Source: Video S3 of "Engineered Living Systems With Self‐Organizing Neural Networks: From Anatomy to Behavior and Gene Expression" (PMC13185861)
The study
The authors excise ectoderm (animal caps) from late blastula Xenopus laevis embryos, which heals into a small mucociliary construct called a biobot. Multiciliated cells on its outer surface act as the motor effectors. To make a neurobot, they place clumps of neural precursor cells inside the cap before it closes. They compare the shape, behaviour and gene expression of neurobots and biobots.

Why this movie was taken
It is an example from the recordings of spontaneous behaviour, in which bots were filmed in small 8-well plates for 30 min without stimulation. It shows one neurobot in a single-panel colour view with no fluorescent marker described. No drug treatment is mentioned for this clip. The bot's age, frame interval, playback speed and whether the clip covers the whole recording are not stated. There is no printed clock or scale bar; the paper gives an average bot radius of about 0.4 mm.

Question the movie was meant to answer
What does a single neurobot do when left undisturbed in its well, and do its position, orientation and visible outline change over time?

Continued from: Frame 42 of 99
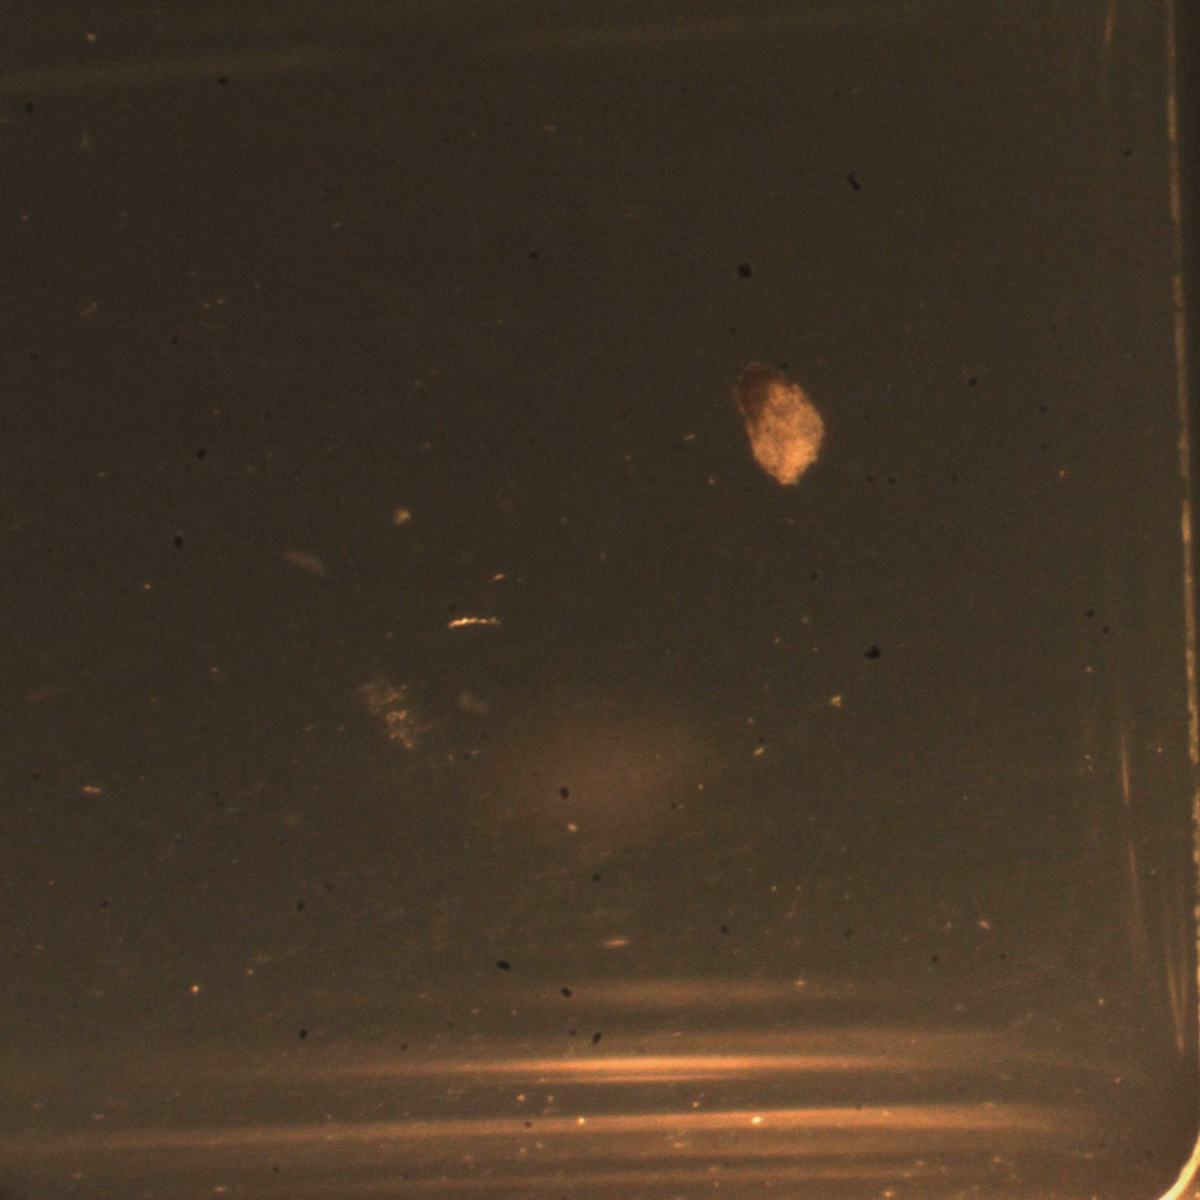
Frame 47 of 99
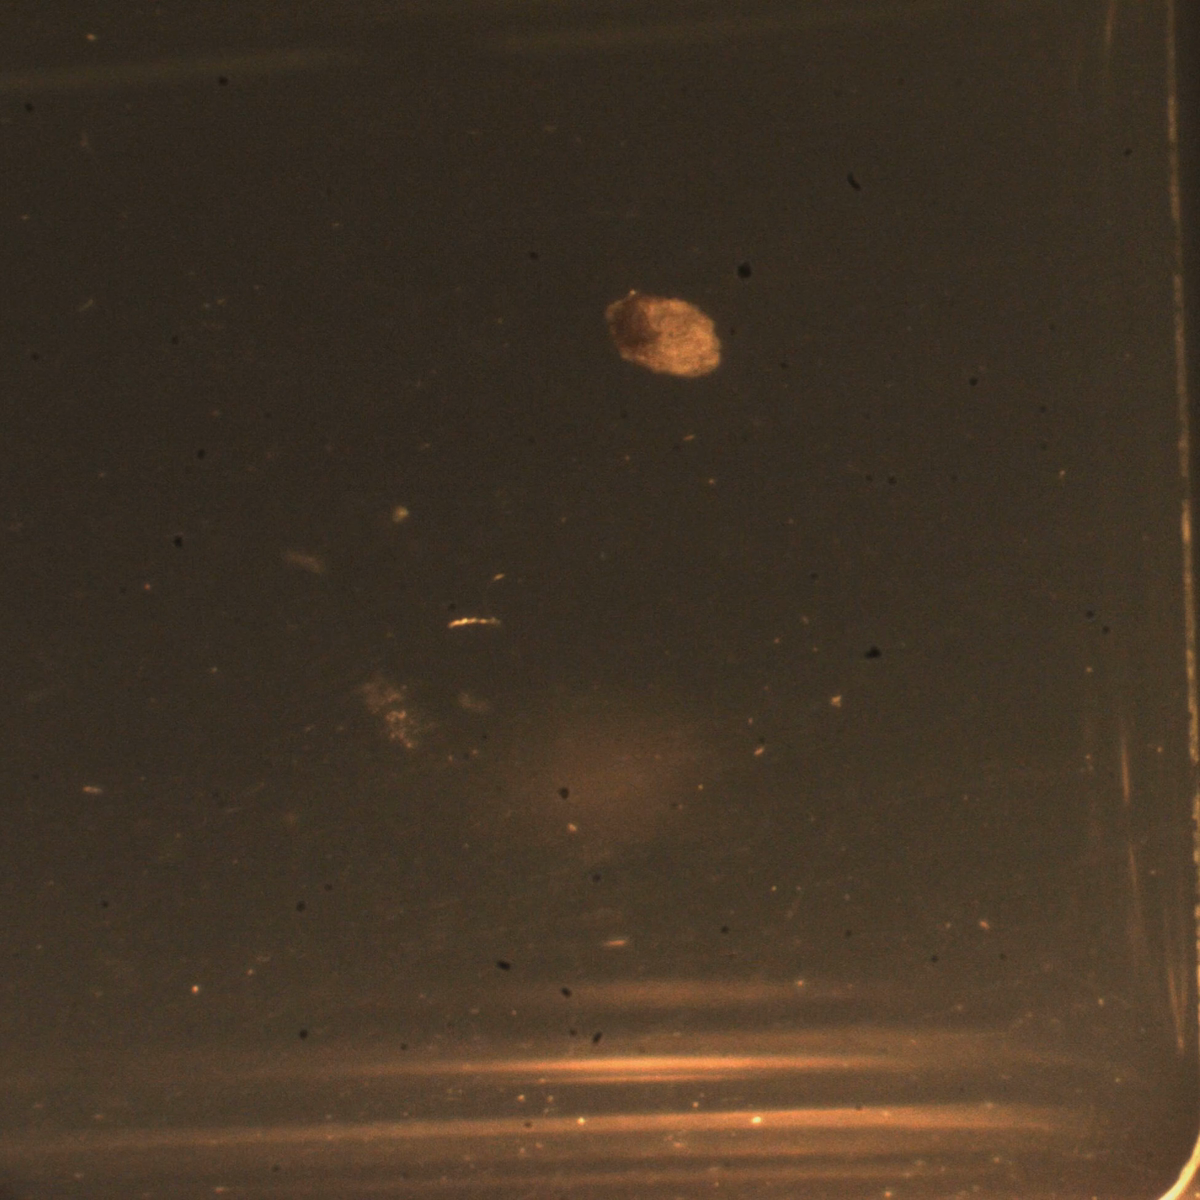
The neurobot swims away from the side wall on a widening arc, with its cilia now yielding more forward travel for each degree of turn. It covers a little over one body length in five steps, against about 0.7 earlier. Full steps are near 0.3 body length, with half-length ones at frames 43 and 46 again fitting uneven sampling. Stronger or better-aligned thrust, or less drag after lifting from the floor, could explain the gain.

The long axis swings about 45-50 degrees in the same sense as the U-turn, so the reversed torque persists. Travel initially points inward of the dark leading end, but the axis catches up by frame 47, reducing sideways slip.

The dark area stays at the leading end as a compact patch rimmed by brighter tissue, favouring pigmented ectoderm over heading-dependent shading. The rear changes from pointed to blunt, probably through more roll or pitch. No clear inner dent accompanies this turn, so my link between the dent and the torque is untested here.

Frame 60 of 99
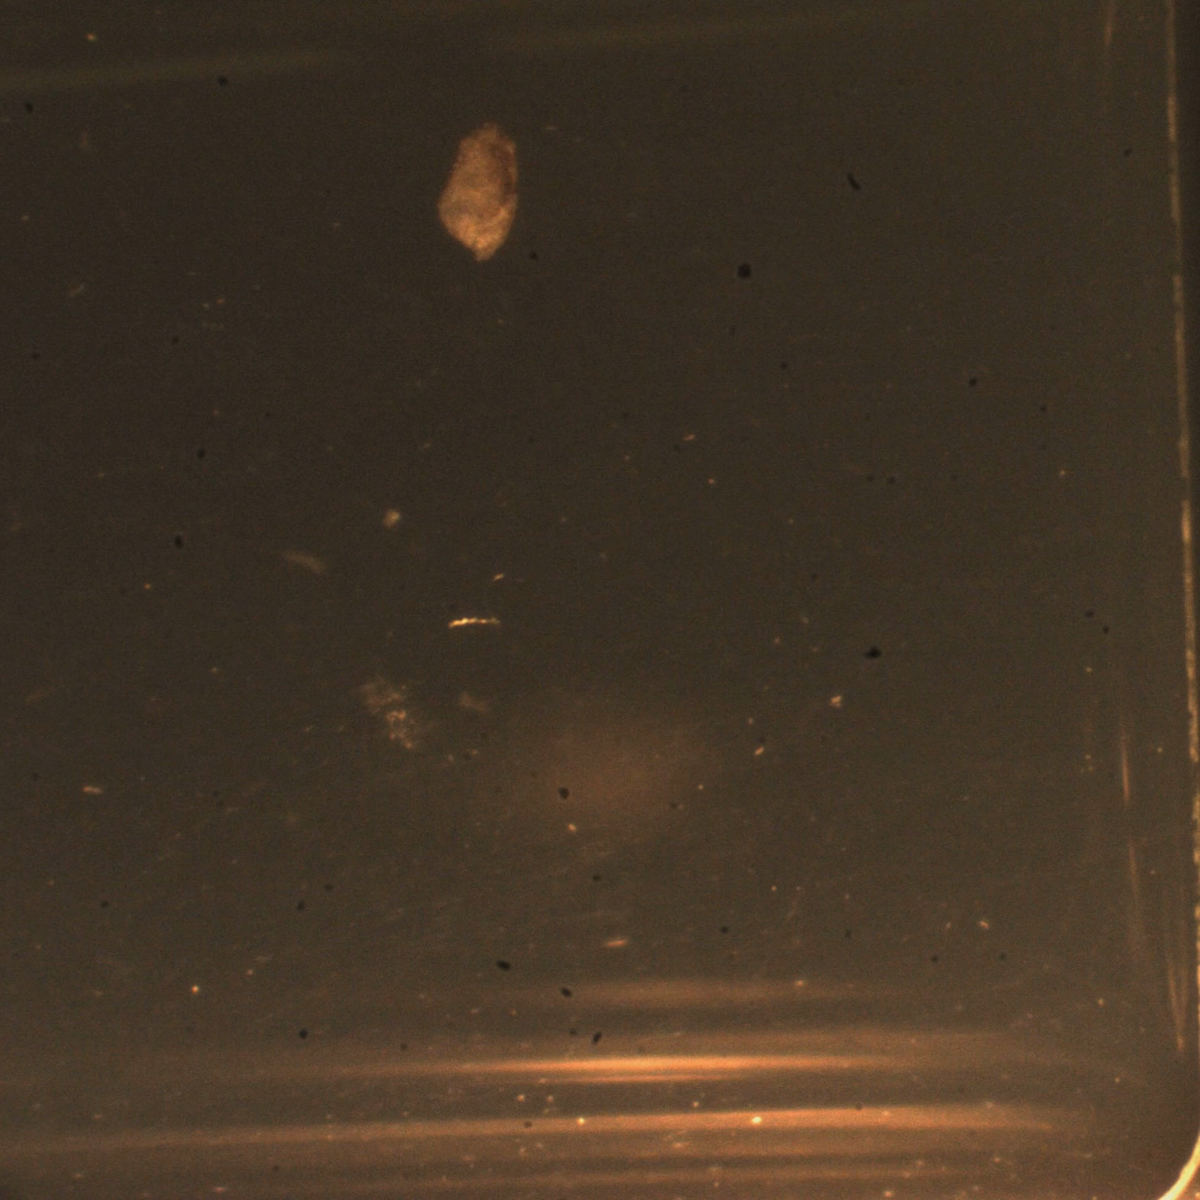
The neurobot's turning torque reverses again while it is still swimming well; the bot then nearly stops travelling but goes on turning. The U-turn rotation persists only weakly to about frame 50. From frame 51 the long axis swings roughly 85 degrees back, in the sense of the first turn and fastest between frames 53 and 56. The bot covers about 1.7 body lengths by frame 56, then only about a fifth of one in the last four steps, too little for uneven sampling to explain, while its axis rotates nearly 30 degrees more. Its cilia are therefore probably still beating, giving torque without much net thrust.

The dark patch breaks up around frame 51 while heading barely changes, so shading by heading is unlikely; a roll, carrying body-fixed ciliary forces round, fits better. The knob then stands out, a dent faces the inside of the new turn by frame 54, as in the earlier turns at frames 25 and 42, and the rear becomes pointed again.

A slow phase also preceded the U-turn. Here the outline keeps its full length, so a strong tilt of the long axis out of the swimming plane is unlikely; local changes in beating, drag near the floor or the well edge, perhaps half a body length ahead as a faint line, remain possible. No contact is visible.

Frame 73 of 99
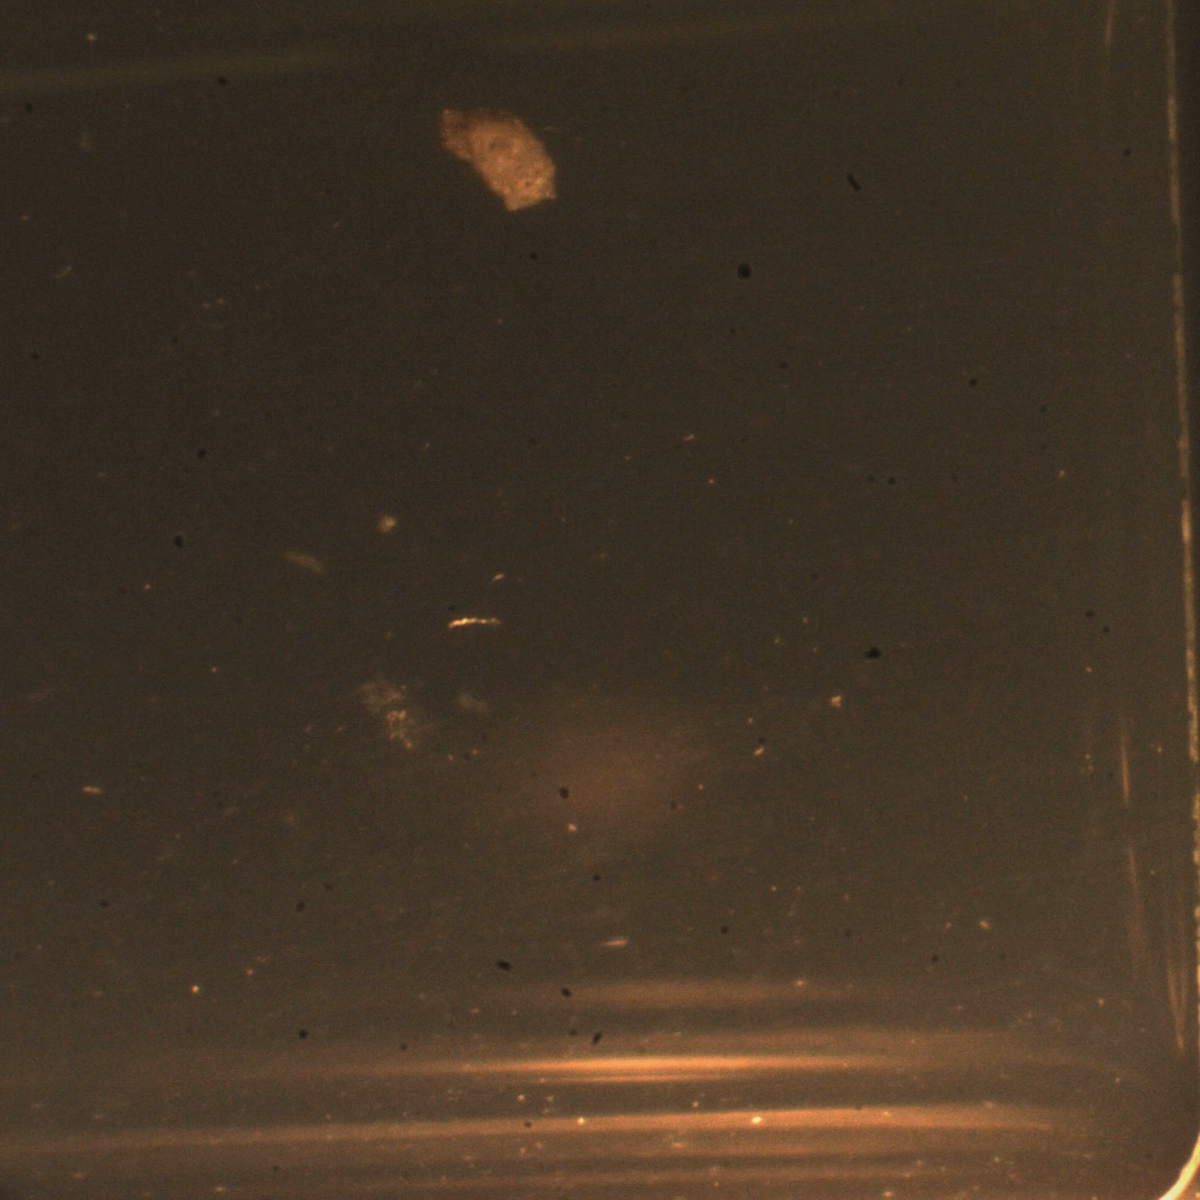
The neurobot pivots almost in place, so its cilia are still exerting torque although it barely travels: its centre ends only about a third of a body length away after 13 steps. The long axis first swings about 45 degrees further in the sense of the first turn, then reverses at about frame 67, turning back only slowly at first. It swings roughly 105 degrees in the U-turn's sense, nearly all of it after frame 69. A general failure of beating is therefore unlikely.

As at frames 34-42, slow travel accompanies a reversal. The rear changes from pointed to blunt and cornered, and a dent beside the dark knob faces the inside of the new turn, as at frames 25, 42 and 54. That again fits rolling or pitching of a stiff body carrying its torque round, although slight bending or a local change in beating remains possible. The knob comes within about a third of a body length of a faint line that may be the well edge; no contact is visible, but the edge could still influence the bot. Neural control is untested.

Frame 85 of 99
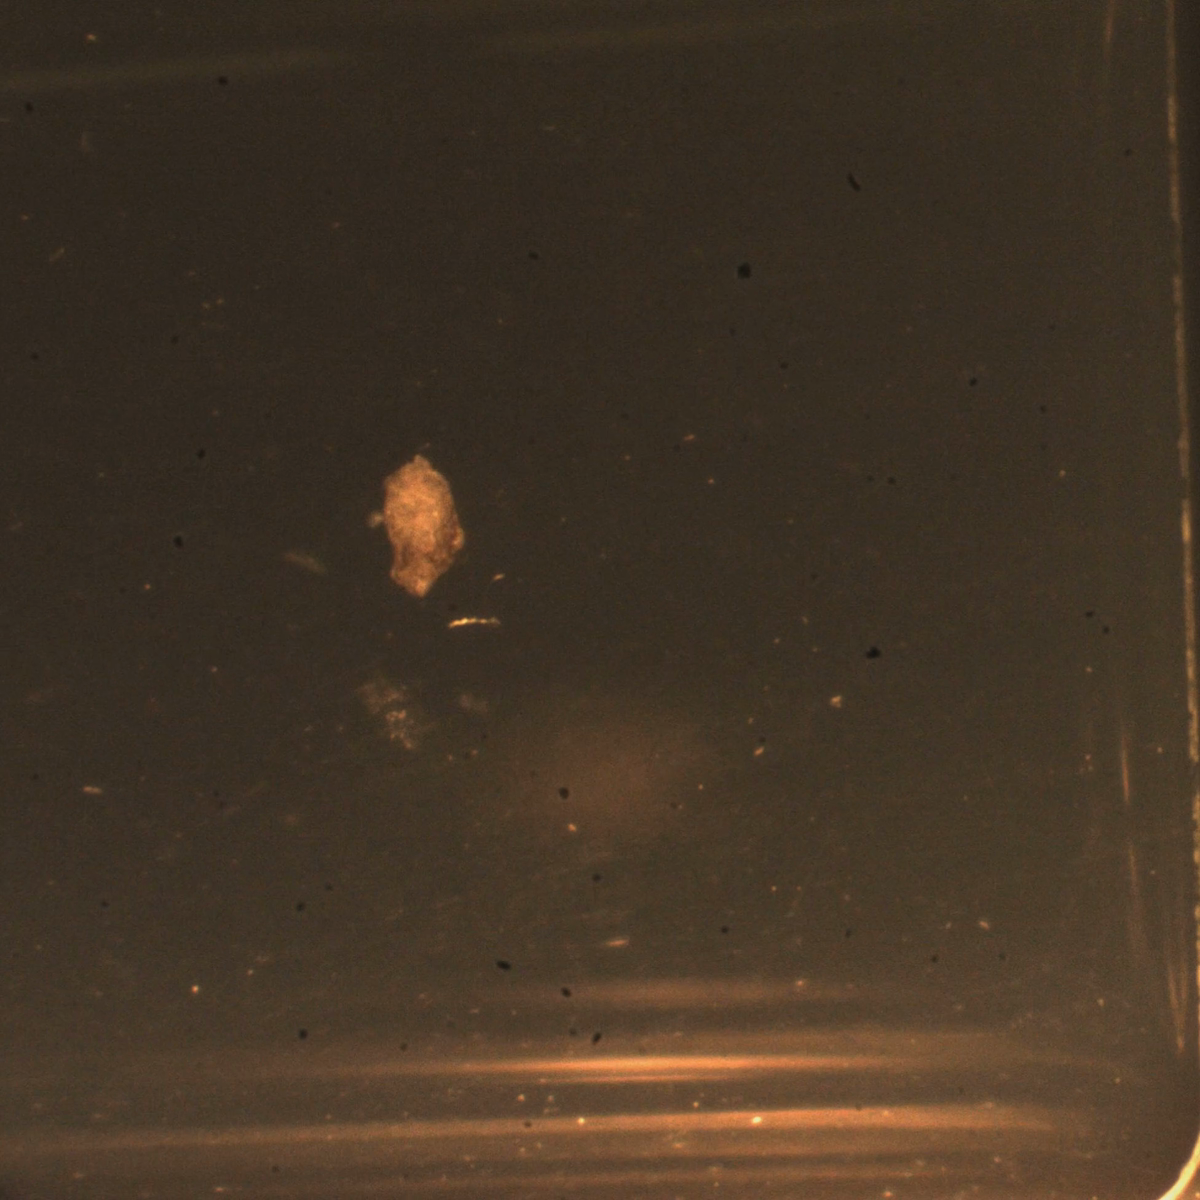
The neurobot leaves its pivot and swims off, its cilia again giving strong thrust: it travels about 2.7 body lengths knob-first, away from the stall site. The U-turn-sense torque continues, swinging the long axis roughly 140 degrees by frame 82, mostly before frame 79, while travel accelerates to nearly half a body length in one step, the fastest so far. This repeats the pivot-then-run sequence of frames 34-42, so the stall was reversible and beating had not failed. Afterwards full steps shrink to about a quarter of a body length, and from frame 83 the axis edges back about 10 degrees: the turn reverses while the bot is still moving briskly.

The dent faces the inside of the turn until about frame 77, then fills; by frame 85 a notch marks the opposite flank, the inside of the incipient new turn. A similar handedness change accompanied the reversal at frame 34, so a roll carrying body-fixed ciliary forces round remains the best guess, with bending or altered beating possible.

The apparent bud at frame 85 is a loose particle the bot reached. It shifts only slightly, so strong ciliary flow there is not evident.

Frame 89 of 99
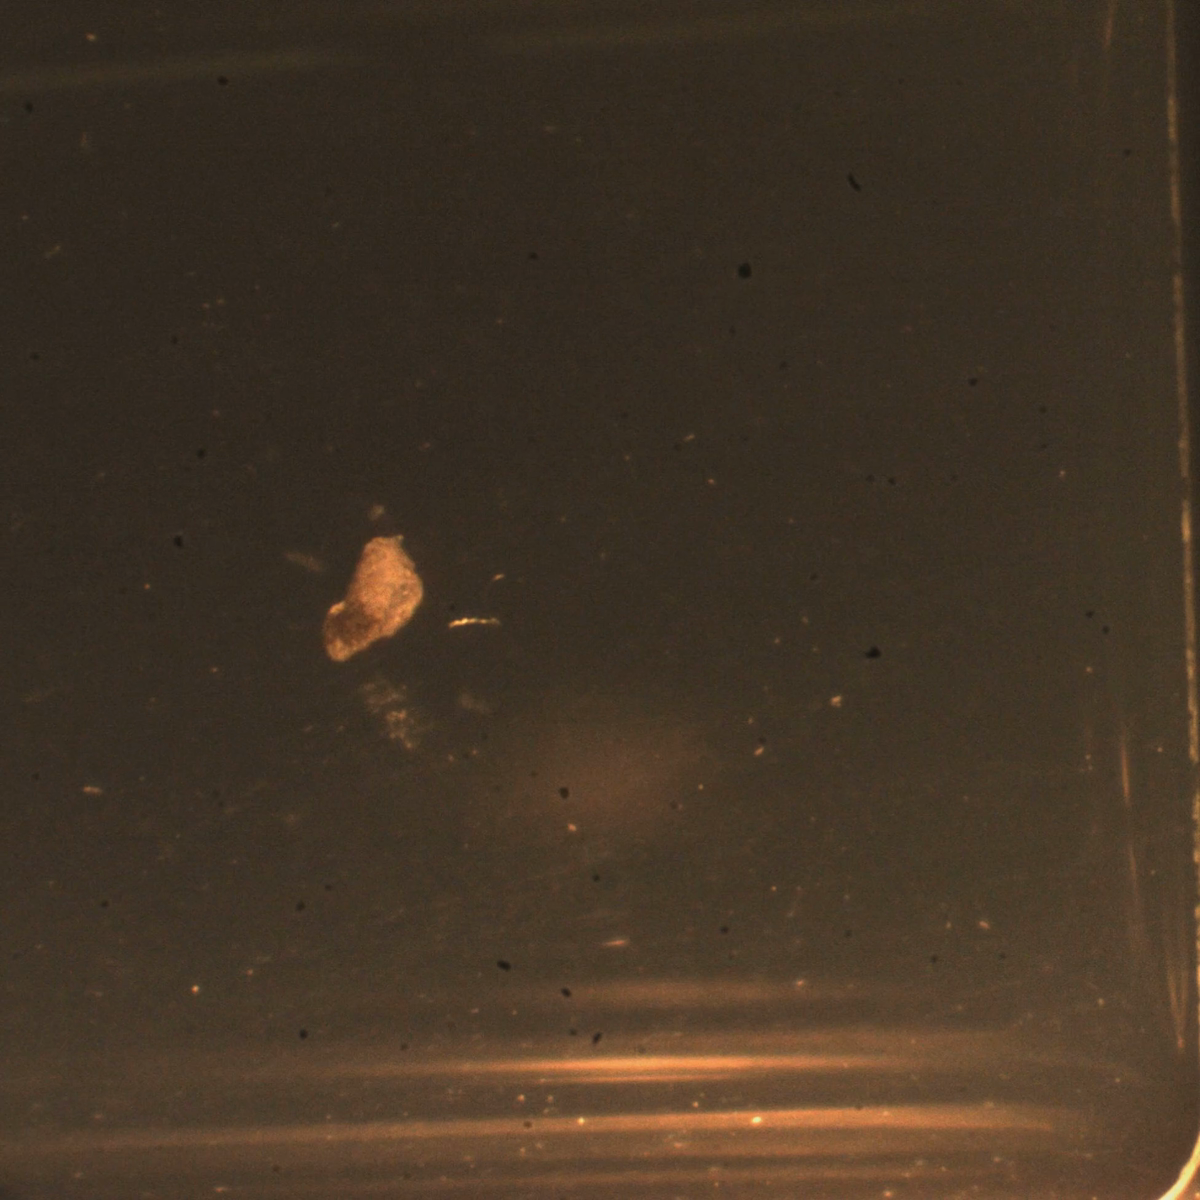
The neurobot's net ciliary torque has reversed once more: the slight swing back at frame 85 grows into a turn in the sense of the first one. The long axis rotates about 35 degrees, more than half of it between frames 88 and 89. The body covers about 0.6 body length knob-first, with travel angled toward the inside of the turn. Travel nearly pauses between frames 87 and 88, but uneven sampling could explain one short step. The axis had already begun to swing back while the bot was swimming at a good pace, so a reversal does not need a slow phase.

The notch of frame 85 deepens into a dent on the inside of the new turn, and the dark patch spreads over the leading end. This again fits a rolling, asymmetric body carrying its torque round. The bot keeps its length, so strong pitch is unlikely, while mild bending remains possible.

The particle stays nearly in place as the bot leaves it behind, confirming that the "bud" was not tissue.

